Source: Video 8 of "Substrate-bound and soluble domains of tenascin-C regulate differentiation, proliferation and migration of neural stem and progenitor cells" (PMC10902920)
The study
The authors present fibronectin type III domains of the matrix protein tenascin-C, fused to a human IgG Fc fragment, to neural stem/progenitor cells, either coated on the dish or dissolved in the medium, and examine differentiation, proliferation and migration.

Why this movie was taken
It is the example migration movie for soluble domain 78 (constitutive domains 7 and 8, 25 µg/ml). Cells from embryonic day 13 NMRI mouse cortex, grown as neurospheres and then dissociated, were plated on poly-L-ornithine with EGF, FGF2 and heparin (proliferation conditions). Single panel, greyscale transmitted light (looks like phase contrast). Green is not fluorescence: it marks the migrated distance, from manual tracking. Filming began about 2 h after seeding, one picture every 6 min for 96 h; the file has 961 frames. The analysis used 0.645 µm per pixel; whether this holds for this file is unsure.

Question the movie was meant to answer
How do the cells move over four days with soluble domain 78 in the medium?

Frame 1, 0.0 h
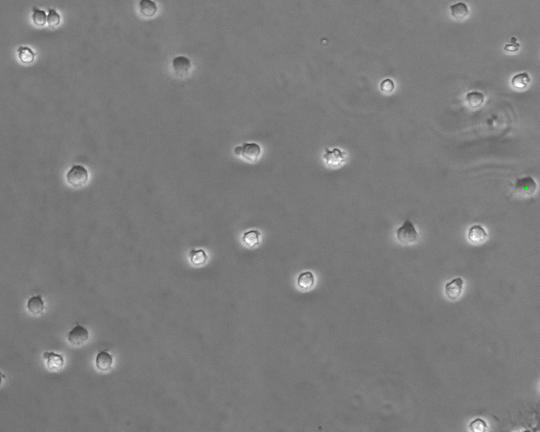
These are neural stem/progenitor cells from mid-neurogenesis mouse cortex, where related radial glia divide near the ventricle and extend long processes. Dissociation has stripped them of neighbours and much of their matrix. Poly-L-ornithine holds them mainly by charge and offers no specific integrin ligand, so to spread and crawl they must build actin-driven protrusions and probably deposit their own matrix. EGF and FGF2 drive survival and division, and heparin helps FGF2 engage its receptor. Tenascin-C is a matrix protein of the germinal zones. Here its domains 7 and 8 are dissolved rather than coated, so they probably act on cell-surface receptors or on matrix the cells lay down, without forming a prepared track. The tracking asks how this affects movement.

About 2 h after seeding, the progenitors are settled but barely spread: most are round, thick and ringed by a phase halo, with no long processes. A few have a pointed edge or small bump, perhaps a first protrusion or a bleb. One knobbly, refractile cell may be blebbing from stress or dying. Most cells stand alone, apart from one touching pair, which could be recent daughters or incompletely dissociated. The one tracked cell has no path yet, so motility cannot be judged.

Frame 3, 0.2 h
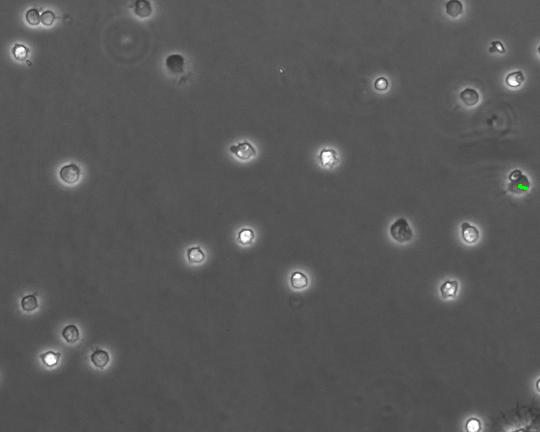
The progenitors are still testing the surface with short, unstable protrusions and have not begun to crawl. Nearly all of them shift together by about the same small amount, including the touching pair, so the stage or dish moved. The tracked cell's first short path matches this common shift and is not yet evidence of migration.

Outlines do change from cell to cell. One cell has lost its pointed tip, two others have become more angular, and the tracked cell and a neighbour now show a small rounded knob. Rounded knobs suggest blebs, where membrane briefly detaches from a contractile actin cortex, while angular corners suggest actin-driven attachment points; a small particle or cell resting on the tracked cell is also possible. A focus change makes the finer differences uncertain. The knobbly cell is still refractile and irregular, so stress or death remains open. Any effect of domain 78 cannot be judged yet.

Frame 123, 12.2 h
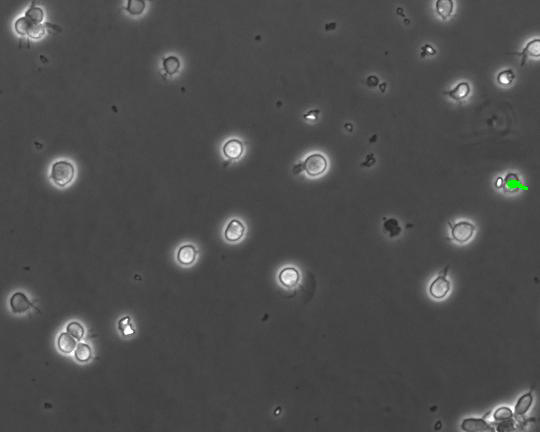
The progenitors now make thin processes and short moves, but few travel far. Many bodies stay round and halo-ringed while spikes come and go, and one has become teardrop-shaped behind a tapered process. This suggests protrusion without enough lasting traction for sustained crawling.

Three separate neighbours crept into contact by about 7 h, then packed from a chain into a compact trio. No division is needed to explain it; cell-cell adhesion, perhaps cadherin-based, probably holds them. In the original touching pair, one partner reached a nearby cell with a process near 7 h and let go. The pair then shared one large outline from 8 to 10 h and parted into two bodies again by 11 h, so one cell had probably lain over the other; the nearby cell joined them by about 11.6 h to make a second trio. Several cells look larger, consistent with mitogen-driven growth, while cells beside the fibrous clump have lengthened.

Two cells died early: a small round one darkened into a remnant by 0.6 h, and a thick one shrank and broke into dark remnants by about 3 h. Another blebbed near 8 h and again near 11 h but became smooth each time, so blebbing is not always fatal here. The tracked cell mostly jitters in place; its earlier knob may have been the refractile particle now beside it. Without a control, this weak movement cannot be credited to domain 78.

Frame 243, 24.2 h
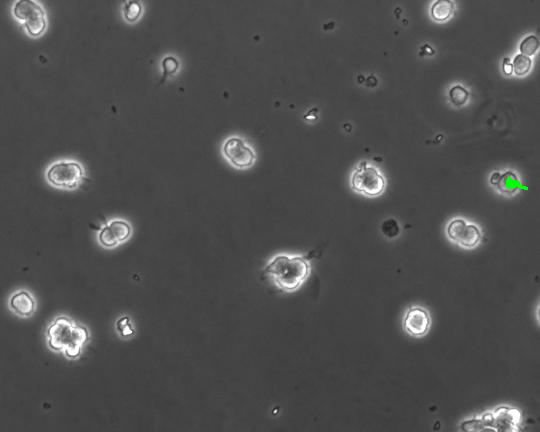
The progenitors have entered a wave of division, and pairs of daughters are starting small clones. The clearest case is a cell above the crescent-shaped residue: still round at 18.0 h, it is barrel-shaped at 18.2 h, blebs vigorously until 18.8 h and is two spiky daughters by 19.0 h, a normal-looking anaphase and cytokinesis in under an hour. At least three other isolated cells become touching pairs with no neighbour arriving, so division is the likeliest explanation; these pairs sometimes look single again, probably because the daughters stack or turn end-on. EGF and FGF2 probably drive this, and adhesion probably keeps daughters together, as in early neurospheres.

Movement is brief and uneven. One cell stayed put until about 14 h, crawled roughly two cell diameters by 18 h, picking up a tuft of dark debris on the way, then became a pair. Another can be followed continuously as it ran nearly three diameters between about 20.8 and 22 h, stopped, and became a pair by 24 h. Cells also join without division: a spiky neighbour crept down to the first daughters and attached at about 23.6 h, so that cluster is no longer a clone.

The tracked cell still only jitters, so its path under-represents this motility. Domain 78's contribution remains untestable without a control.

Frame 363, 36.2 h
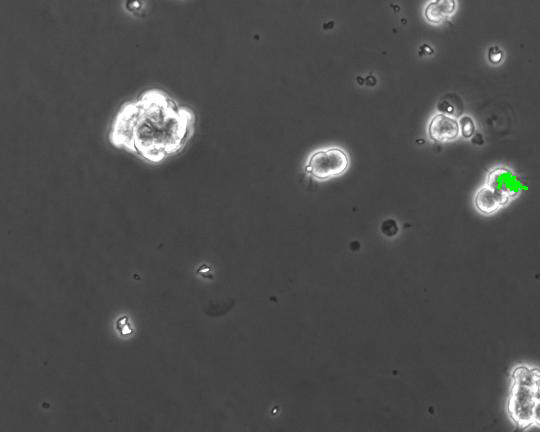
The progenitors have moved from dividing in place to travelling as pairs and clusters that merge, so these early neurosphere-like bodies are not strictly clonal. At 28.0 to 28.4 h three groups in the lower middle joined into one. On the left, two of three neighbouring groups touched and fused by 33.0 h and then left over the upper margin; the third stayed until a different, larger aggregate came in from the left margin and absorbed it between 34.0 and 34.4 h. By 36 h this aggregate had travelled about its own diameter. Adhesion, perhaps through cadherins, probably holds and compacts the cells, helped by actomyosin tension. In other neural progenitor cultures spheres also fuse readily on contact, and calcium removal prevents adhesion (PMC3367915).

Debris stays put while groups move in different directions, arguing against stage drift or uniform flow. Short spikes fringe several groups, consistent with active traction, though loosely attached clusters may also roll or be nudged by currents.

The tracked cell gained partners at 30.8 to 31.0 h, when the neighbouring pair approached and joined it, yet its path remains confined. A cell at the upper margin became a dark body with a bright spot by 26 h, probably dying. Without a control, none of this can be assigned to domain 78.

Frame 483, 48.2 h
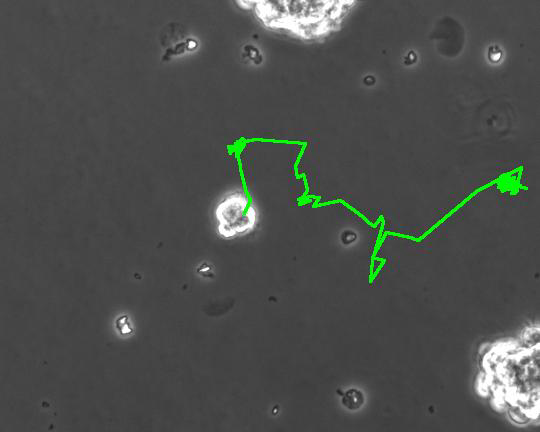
The progenitors now live almost entirely in aggregates, and the tracked group has come loose from where it sat for over 40 h. From 37 to 43 h its cells repeatedly rounded up into one compact body and loosened into lobes without leaving the spot. It let go abruptly between 43.0 and 43.2 h, moving about two and a half of its own diameters from one image to the next. By 48 h the group lay about six or seven of its own diameters away, having made long straight jumps separated by tight knots of jitter. This suggests weak anchorage that repeatedly fails and re-forms. Such jumps look too fast for ordinary crawling, so rolling or drifting probably contributes, weakening my earlier emphasis on traction; in other cultures undisturbed neurospheres are also reported to propel themselves with beating surface processes (PMC3367915), which this image interval could not resolve. Fixed debris rules out stage shift, and a dark remnant was displaced as the group passed, probably pushed or dragged.

Two compact groups above the tracked one met and became one larger cluster by 37.8 h, which then left over the upper margin. Two large aggregates shift in and out at the margins. The path now follows a group, not a single cell, and domain 78's role remains untestable without a control.

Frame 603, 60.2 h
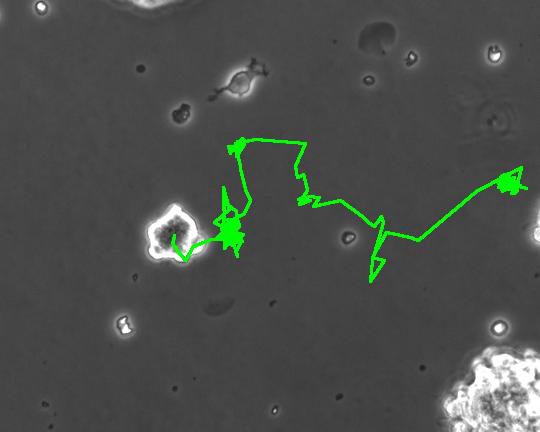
The tracked group re-anchored and then broke loose again, supporting intermittent attachment. From about 49 to 59.6 h it rocked and changed outline within about its own diameter, then shifted about one diameter by 60 h, gaining pointed corners that suggest adhesion under tension. It looks somewhat larger, through division, flattening or both.

A single cell shows that the substrate still permits spreading. The upper aggregate swept in at 48.8 to 50 h, withdrew, and swept in again at 54.6 to 55.4 h; as it withdrew the second time, a process tip reached the upper margin at 56.0 h and a smooth, round cell stood there by 56.6 h. That cell moved down as a rounded body until after 59 h, then became bipolar with branched ends by 60.0 h. It was probably left behind by, or pulled free of, the aggregate. This fits a migrating progenitor or early differentiation, which shape alone cannot separate.

Debris near the upper aggregate was displaced or lost during its sweeps, probably dragged. The lower-right aggregate swung along the margin and back, and a small bright body on its rim had separated by about 59 h, probably a dying cell shed from its surface.

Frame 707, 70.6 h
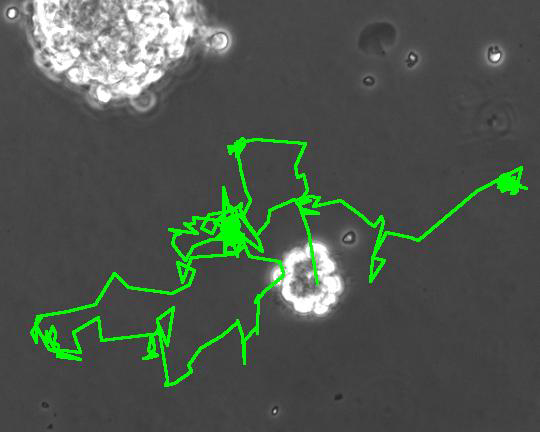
The tracked group now roams almost continuously, with much shorter pauses than before. It looped to the left margin, lingered there around 65 to 67 h, returned to its old anchorage from about 68 h, rocked there until nearly 70 h and had left again by 70.6 h. Such reversals look more like weak adhesion plus rolling or drifting than directed migration. Its outline alternated between angular and rounded, then loosened into bulging rim cells, suggesting shifting tension and cell-cell adhesion; some rounded cells may be preparing to divide. One bright remnant vanished as the group passed, probably swept up. On the right, a middle-sized aggregate entered and pressed against the lower-right one at 63.0 h, and the two became one outline by 63.4 h, so spheres still grow by fusion.

The bipolar cell truly crawls: it extended long, branched processes, touched the upper aggregate at 63.8 h, and stood partly free of it at 65.0 to 65.6 h with a long process pointing away. The aggregate covered it at 65.8 h, but similar processes emerged from under the retreating rim at 67.4 to 68.6 h, and a round pale cell with fine spikes stood in the same place from 69.4 h until the sphere's rim reached it at 70.6 h. It was therefore probably overrun while keeping its own hold on the dish, not incorporated. Spreading and rounding by turns make stable differentiation less likely, without excluding it.

A large aggregate then entered at upper left, perhaps the same one, with round cells loosely attached at its rim. Several loose round bodies also shifted, so fluid motion remains plausible despite fixed debris elsewhere.

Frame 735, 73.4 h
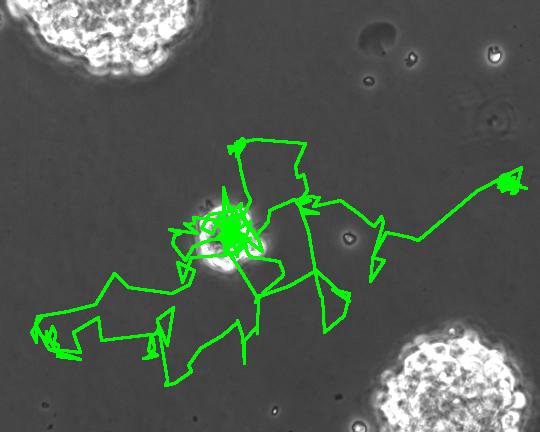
The tracked group lost and regained its anchorage again. It swung toward the right, turned back, and by 72.0 h had travelled a couple of its own diameters to the site of its longest earlier pause, where it has stayed. Cells or the matrix they left there may make this patch stickier, though chance could also explain the return. Its outline went from bulging rim cells to angular and then rounder, so the cells keep shifting without separating.

The large upper aggregate swept fully into view by 71.1 h, drifted left, and then withdrew upward. Until 72.0 h it shared the tracked group's right-then-left motion while debris stayed fixed, which strengthens the case for fluid motion carrying weakly attached spheres. Its changing surface pattern fits rolling, although focus shifts could contribute. A loose round body, probably a cell shed from its rim, also drifted off.

Another large aggregate entered at lower right. Much of the tracked distance is therefore probably passive transport, not crawling, and says little about domain 78.

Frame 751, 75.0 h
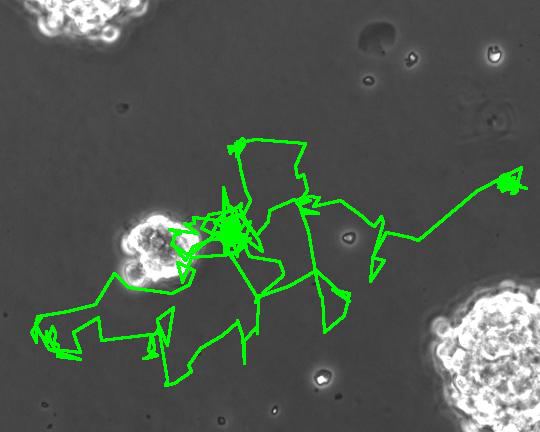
The tracked group held its central patch for another hour or more, then broke free quickly: it only rocked and changed outline until 74.7 h, but by 75.0 h it lay about one diameter to the left. This again fits weak contacts that fail abruptly. Its rim has loosened, with a rounded cell bulging on the lower left, but the group remains together.

The lower-right aggregate moved upward, then steadily right, opposite to the tracked group's final jump. The upper aggregate retreated, dipped back in and withdrew again. These differing paths qualify my idea of a shared current: local swirls, rolling or uneven attachment are more likely than one uniform flow.

The lower-right aggregate also released a small body from its upper rim between 73.7 and 74.2 h. Dark with a bright spot, it is probably a dying cell. It drifted down and left, as another loose body did below, so passive transport still operates. Smooth round rim cells could be mitotic or loosely attached.

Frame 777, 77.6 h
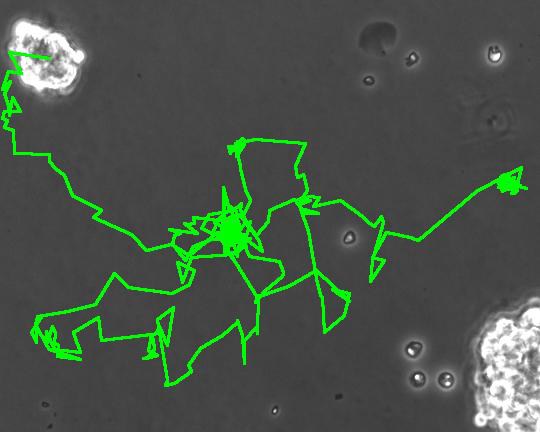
The tracked group has abandoned its anchorage and left in one fast run, about 2.5 of its own diameters up and left within an hour. Its rim pulled in from lobed to nearly round by 75.4 h, so the cells stayed tightly adherent while contact with the dish failed. It then slowed, creeping upward along the left margin until after 77.2 h, and came back fully into view by 77.6 h. While the margin cut it off, its true centre lay partly outside the field, so that stretch of path and the final jump are unreliable.

The lower-right aggregate moved right as the group went left, then both reversed, again ruling out one uniform flow. Loose bodies drifted left, one going from the upper middle of the field to the left margin in about an hour, while debris at upper right stayed fixed, so local fluid motion probably persists.

Beside the lower-right aggregate, three small round bodies with bright centres have collected. They are probably dying cells shed from its rim, where at least one first appeared.

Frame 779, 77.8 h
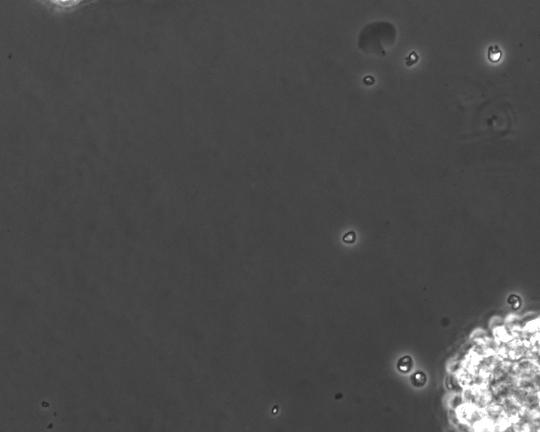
The tracked group has probably let go again and slipped almost completely out of the field: only a bright rim remains at the upper margin, close to where the whole group sat at 77.6 h. If this is the same group, it moved more than one of its own diameters in about 12 minutes, far too fast for crawling, so it was probably carried or rolled while barely attached. The large upper aggregate dipping in is a less likely alternative. The path overlay has gone, so tracking probably stopped because the group left, and the measured distance would cover less than the full four days.

The lower-right aggregate moved left and down as fixed debris held still, again arguing for local motion rather than a stage shift. Its rim shows smooth, rounded cells. Of the three probable dying bodies beside it, one shifted, one held its place and one vanished, perhaps swept beneath the advancing rim. Another such body now lies above the aggregate, shed or displaced.

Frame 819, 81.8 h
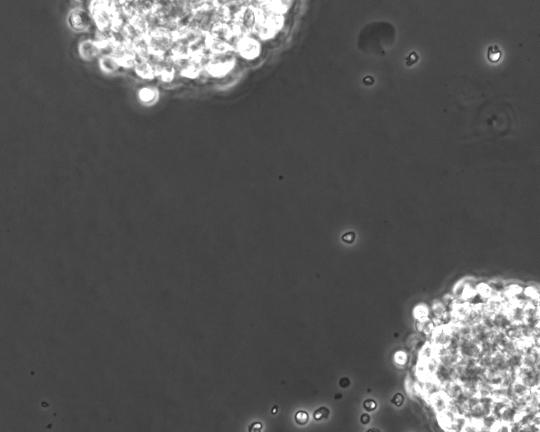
The progenitors visible here now live only in large, weakly anchored spheres; no spread or crawling cell remains in this field, which says nothing about the rest of the dish. The bright rim at the upper margin had withdrawn by 78.2 h, leaving only a faint halo for a short time, and from 80.6 h a large aggregate swept in there, advancing further by 81.8 h. It looks much too large to be the tracked group alone, so it is probably the earlier upper aggregate, perhaps joined by that group out of view.

The lower-right aggregate sank toward the margin until 79.1 h, then returned left and upward. Fixed debris excludes stage movement, while an elongated dark body drifted from the upper margin across part of the field between 79.4 and 80.6 h, so local flow probably still contributes.

Bright, round cells protrude from both rims; they may be rounding for mitosis or detaching. Small bodies collect beside the lower-right aggregate, probably dying cells shed from it or gathered by flow, so growth and cell loss may coexist. Without a control, domain 78's role remains unclear.

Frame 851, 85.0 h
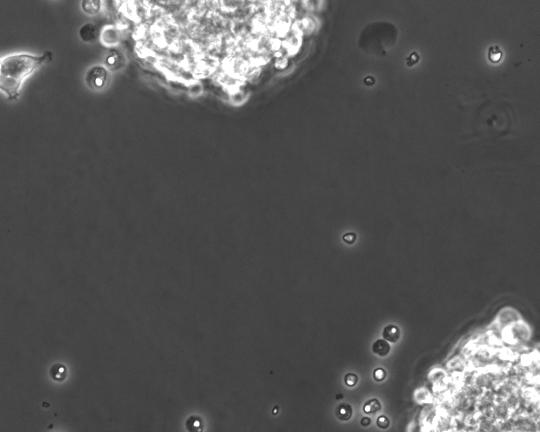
Cells at the aggregate surfaces are rounding up, detaching and, in at least one case, dying. A smooth, bright round cell lay clear of the lower-right aggregate by 83.2 h and held nearly still from 83.8 h. It was still uniformly bright at 84.2 h, mottled at 84.4 h, and by 84.6 h a dark body with a bright spot occupied its place. This probably records loss of membrane integrity and cell contents within about half an hour, the spot perhaps being condensed chromatin. A neighbouring dark body with a bright spot lost its spot by 84.0 h, perhaps a later stage. The sequence supports calling the similar bodies dying, and shows that a bright, round cell need not be mitotic. More such bodies now surround both aggregates, though flow may gather them: one with two bright spots drifted from below the upper sphere to the left margin within about an hour and a half.

A flattened, angular little group also entered at the left margin from 83.8 h. Two cell outlines show at 84.2 h, and by 85.0 h it points a tapered process toward the upper aggregate, so the dish still permits spreading.

Both spheres swung in and partly withdrew beside fixed debris, so weak anchorage persists.

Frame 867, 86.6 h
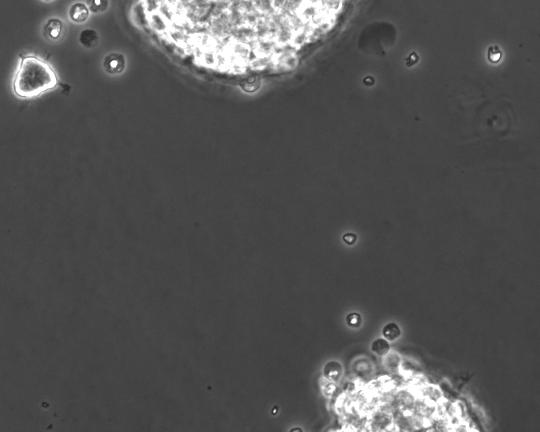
The flattened group at the left margin shows traction at work, unlike the drifting spheres. Its process still reached out at 85.2 h; by 85.4 h it had released its rear and drawn up into a smooth ellipse, and by 85.6 h into one bright, rounded body nearer its front, probably by actomyosin pulling. Fine spikes persisted around it, and it is triangular by 86.6 h, with a dark tuft beyond one corner. Even when rounded it is clearly wider than the lone cell that crawled here a day earlier, and separate outlines were visible while it was spread, so these are a few tightly adherent cells contracting together. A retract-and-respread cycle fits better than mitotic rounding.

The lower-right aggregate moved left while the upper one edged right, against fixed debris. One pale round rim cell had come free by 85.6 to 85.8 h, then became a darker body with a bright spot by 86.0 to 86.2 h, repeating the earlier death sequence within an hour. A similar body entered from the right at 85.8 h and drifted left past the stationary dark pair, so loose bodies at the rim are partly imported by flow as well as shed.

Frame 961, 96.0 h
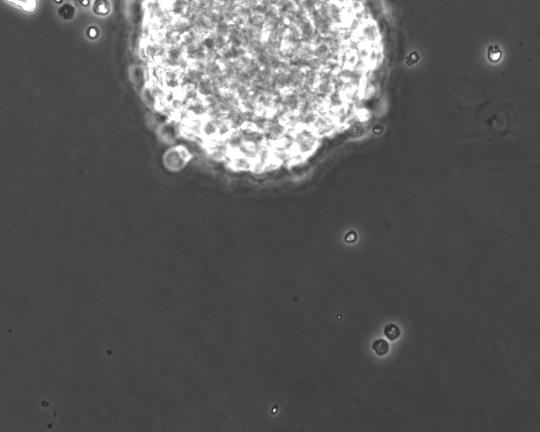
By four days the progenitors have formed a sphere of many tightly adherent cells that still slides over the dish. Both aggregates had nearly left by 88.2 h. The upper one, if it is the same, showed its rim again from about 89.6 h and advanced persistently until most of it is in view, while the lower-right one never came back. Its weak attachment probably still allows rolling or drift. The stationary dark pair stayed put, but a dying body in the sphere's path vanished and another remnant was apparently pushed along its right rim. Smooth round cells still bulge from the surface, either mitotic or loosening.

The flattened group at the left margin kept cycling: branched processes at several corners and at least three cell outlines at 88.0 h, a compact round body by 88.6 h, spread again by 89.2 h, drawn up at 89.6 h with a thin flattened cell trailing, a two-lobed chain at 91.2 h, then round at 92.4 h. The cells thus contract and respread together about every hour or two without parting for long. They had left view by 93.8 h; the bright edge in the upper-left corner at the end may be them.

Thus crawling and passive aggregate transport coexist; without a control, domain 78's effect remains unresolved.

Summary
Dissociated cortical progenitors on poly-L-ornithine, which offers charge-based adhesion but no specific integrin ligand, progressively favoured one another over the dish. At 0 h they were mostly round and single. By 12 h they made short-lived processes and small moves, some had gathered into groups and two had died. Around 18–24 h several divided, probably driven by EGF and FGF2, and daughters stayed paired. From 28 h pairs and clusters fused repeatedly into neurosphere-like aggregates, probably held by cadherins; two aggregates still fused at 63 h.

The tracked cell jittered near its start and gained partners at 31 h. The group broke loose at 43.0–43.2 h, then alternated between anchored pauses and abrupt runs until it probably left the field at 77.8 h. Large aggregates swept in and out beside fixed debris, while a single bipolar cell crawled at 60–66 h and a small flattened group spread and contracted at 84–92 h. Some rim cells detached and died. By 96 h one large sphere dominated the field.

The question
The movie answers the question partly. With soluble domain 78 present, single cells moved little and intermittently for about the first day (0–24 h), the fastest covering nearly three diameters in just over an hour, then travelled mainly as groups. The tracked path was still confined at 43.0 h and ranged over much of the field by 73.4 h, with tight knots joined by long jumps, the largest about two and a half group diameters between consecutive images. Those jumps look too fast for crawling, so rolling, drift or sphere locomotion probably supplies much of the distance. The path follows a group from 31 h and ends at 77.6 h, so it covers neither one cell nor four full days. The study's PBS control movie shows the same pattern: about a day of jitter, release at roughly 29 h, long jumps, fusion and a large sphere with shed cells around it. This behaviour is therefore not specific to domain 78, and one track per condition cannot show whether the domain alters its timing or extent.

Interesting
1. Anchorage held while the tracked group repeatedly rounded and loosened (37–43 h), then failed within one image interval, and the group later returned to an earlier resting patch. Cell-cell adhesion and tension may outcompete weak substrate contacts, and deposited matrix may mark sticky sites. Confidence is low to moderate: this is one group. N-cadherin blocking, laminin coating and staining the vacated patch for matrix would test it.

2. Crawling and transport of whole spheres coexist, with or without domain 78, so tracked distance may partly measure detachment. Neurospheres elsewhere are reported to move spontaneously with beating surface processes and to fuse even at low density (PMC3367915), so not all sphere motion need be passive. Confidence is fairly high for weak attachment, moderate for fluid motion. Tracer beads, fast imaging of the sphere surface, myosin or Arp2/3 inhibition, and separate scoring of single cells and spheres would test it.

3. Smooth, round cells freed from aggregate rims became dark bodies with a bright spot, the change itself taking about half an hour (84.2–84.6 and 85.6–86.2 h). Lost contact could trigger death, or dying cells could be expelled. Confidence is high that they died, low on cause. Live caspase and membrane-integrity dyes, caspase inhibition and a mitotic marker would order the events.

